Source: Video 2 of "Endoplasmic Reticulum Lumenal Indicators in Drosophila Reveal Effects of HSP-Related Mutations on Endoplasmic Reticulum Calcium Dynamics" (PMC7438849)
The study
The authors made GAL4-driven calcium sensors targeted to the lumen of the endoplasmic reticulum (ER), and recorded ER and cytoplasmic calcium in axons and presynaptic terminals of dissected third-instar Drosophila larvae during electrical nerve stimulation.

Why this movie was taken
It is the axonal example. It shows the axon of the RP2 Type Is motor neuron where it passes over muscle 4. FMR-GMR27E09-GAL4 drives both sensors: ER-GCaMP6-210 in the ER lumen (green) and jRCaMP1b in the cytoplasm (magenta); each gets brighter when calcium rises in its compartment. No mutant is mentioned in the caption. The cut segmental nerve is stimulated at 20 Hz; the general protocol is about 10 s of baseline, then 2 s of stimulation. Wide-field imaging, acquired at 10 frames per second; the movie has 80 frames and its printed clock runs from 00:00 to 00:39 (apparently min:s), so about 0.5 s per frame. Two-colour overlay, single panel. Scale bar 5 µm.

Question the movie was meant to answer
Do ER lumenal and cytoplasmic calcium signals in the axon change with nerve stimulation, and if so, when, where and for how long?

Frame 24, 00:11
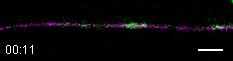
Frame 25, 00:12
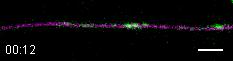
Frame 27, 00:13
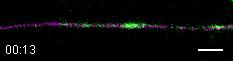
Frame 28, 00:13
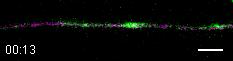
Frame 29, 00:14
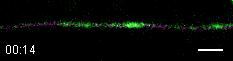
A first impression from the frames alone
ER lumenal gain outlasts the cytoplasmic transient by more than 20 s and has not recovered when the movie ends. Seen: ER-GCaMP6-210 brightens from about frames 24-25, is fullest around frames 32-36 and is still above its pre-stimulus level at frame 80. jRCaMP1b is near rest by about frames 34-36. Established: SERCA loads the ER from a calcium-rich cytoplasm. Inference: a roughly 2 s train leaves a long lumenal trace that could store recent firing history, for example by changing later calcium uptake, release probability or lumenal chaperone activity. Slow sensor unbinding is unlikely for a low-affinity sensor but is not excluded, and bleaching obscures the true decay.

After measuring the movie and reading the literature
Axon ER calcium stays raised after firing
In one filmed fly axon, the calcium signal inside the endoplasmic reticulum stays raised for nearly half a minute after about two seconds of nerve stimulation, long after the cytoplasmic signal has largely settled; the source paper already says and plots this.

The tests that would settle the mechanism are missing: no SERCA block, no calcium-insensitive lumenal marker, no in-situ sensor off-rate and no second train. What follows is one axon and one train.

In this larval motor axon a roughly two-second train raises calcium signals in two compartments with very different time courses. The cytoplasmic signal half-rises at frame 24, peaks at frame 25 and is below half by frame 29. The ER-lumen signal half-rises at frame 26, reaches its maximum by about frame 32, holds to about frame 38, then falls slowly; 64% of the gain remains over the last ten frames, and the fitted decay constant, about 47 s, exceeds the record. At the end, the ER signal is still raised in 22 of 23 segments along the axon, against 0 of 23 in a baseline test and 0 of 16 off the axon. The first reader's observation is confirmed.

Some measurements go against a clean reading. Magenta is also slightly above rest in 8 of 23 segments, and the axon shifts about one pixel at stimulation and stays there. A small movement contribution is therefore likely, but of the 15 segments without magenta residue, 14 remain raised in green. Percentages are approximate because the overlay is clipped.

In the neuromuscular movie, two of three boutons end above baseline, with 63% and 24% of their gain; the third ends below it. Two of the three shift by about two pixels, so that movie repeats persistence only weakly. The paper also shows a recording in which the ER dips and recovers without a sustained rise.

The best explanation is activity-driven ER uptake followed by slow leak. The frequency dependence and the stronger response of a matched-affinity sensor support a real lumenal calcium rise. SERCA is inferred. Slow sensor unbinding and lumenal pH are unlikely but untested. A store of firing history is speculation; the paper finds no correlation of ER and cytoplasmic peaks at this axon site (N = 6), though it does at axon entry (N = 4).

The paper reports the finding. It describes a sustained response returning in some cases over minutes, and says effects could endure well beyond the train, with lumenal calcium not always returning to baseline. Supplementary Figure 2B plots it for this site and frequency. A later study reports a lagging, outlasting ER rise at larval terminals. What is added here is a rough decay constant and a segment count. The finding is real, but already in print.

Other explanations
1) Slow sensor unbinding explains the plateau (about 8%). For: off-rate not measured in situ; the paper notes slower dynamics reported for these constructs. Against: a low-affinity sensor (Kd 210 uM) should unbind fast (established knowledge). I withdraw the falling top bouton of Video 1 as evidence against this, because it shifts about 2 px. 2) Movement or focus change as main cause (about 4%; a small contribution is likely). For: lasting 1 px shift; late magenta residue in 8 of 23 segments. Against: 15 of 23 segments have no such residue, and 14 of those 15 are still raised in green; off-axon strip 0 of 16. 3) Lumenal pH or another non-calcium effect on the sensor (about 6%). For: no insensitive marker. Against: sensors of different affinity respond differently, which is not decisive, since they differ in more than affinity. 4) Bleach correction or display scaling (about 2%). Against: flat background, downward pre-stimulus drift, time-locked onset. 5) jRCaMP1b bleed-through into green: does not explain the late phase in the segments where magenta is back at rest.

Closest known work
Nearest: PMC7438849 (opened, the source): same neuron, site, sensors and 20 Hz train, plotted in Supplementary Fig. 2B. Left as new: only a rough decay constant (about 47 s), a per-segment count, and display of 39 s rather than 25 s. PMC10072275 (opened in passages): same sensor in larval Type Is and Ib terminals, a rise that "lagged and outlasted" the cytosolic response; terminals not axon, and Type Is often dips first. PMC7902852 (opened in passages): simulated hippocampal synapse in which ER stores keep "a better history" of release; a model on short-term-plasticity timescales. PMC10467020 (opened in passages): evoked presynaptic ER calcium rise in rodent boutons. de Juan-Sanz 2017 (PMC5325711): not openable; known here only as cited by the others.

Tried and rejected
Bleaching, background rise, saturation and repeated frames as causes of the late green signal. Movement is not fully rejected: it may contribute a little. My first Video 1 mask was empty, so I used discs on boutons found by their magenta response; the 'side' disc found no response in either colour and is not counted. Checking position then showed about 2 px shifts in two of the three boutons, so I dropped the top bouton's decay as evidence. Searches found no open paper testing the firing-memory idea with a measured lumenal signal in an axon; this covers titles and abstracts only.

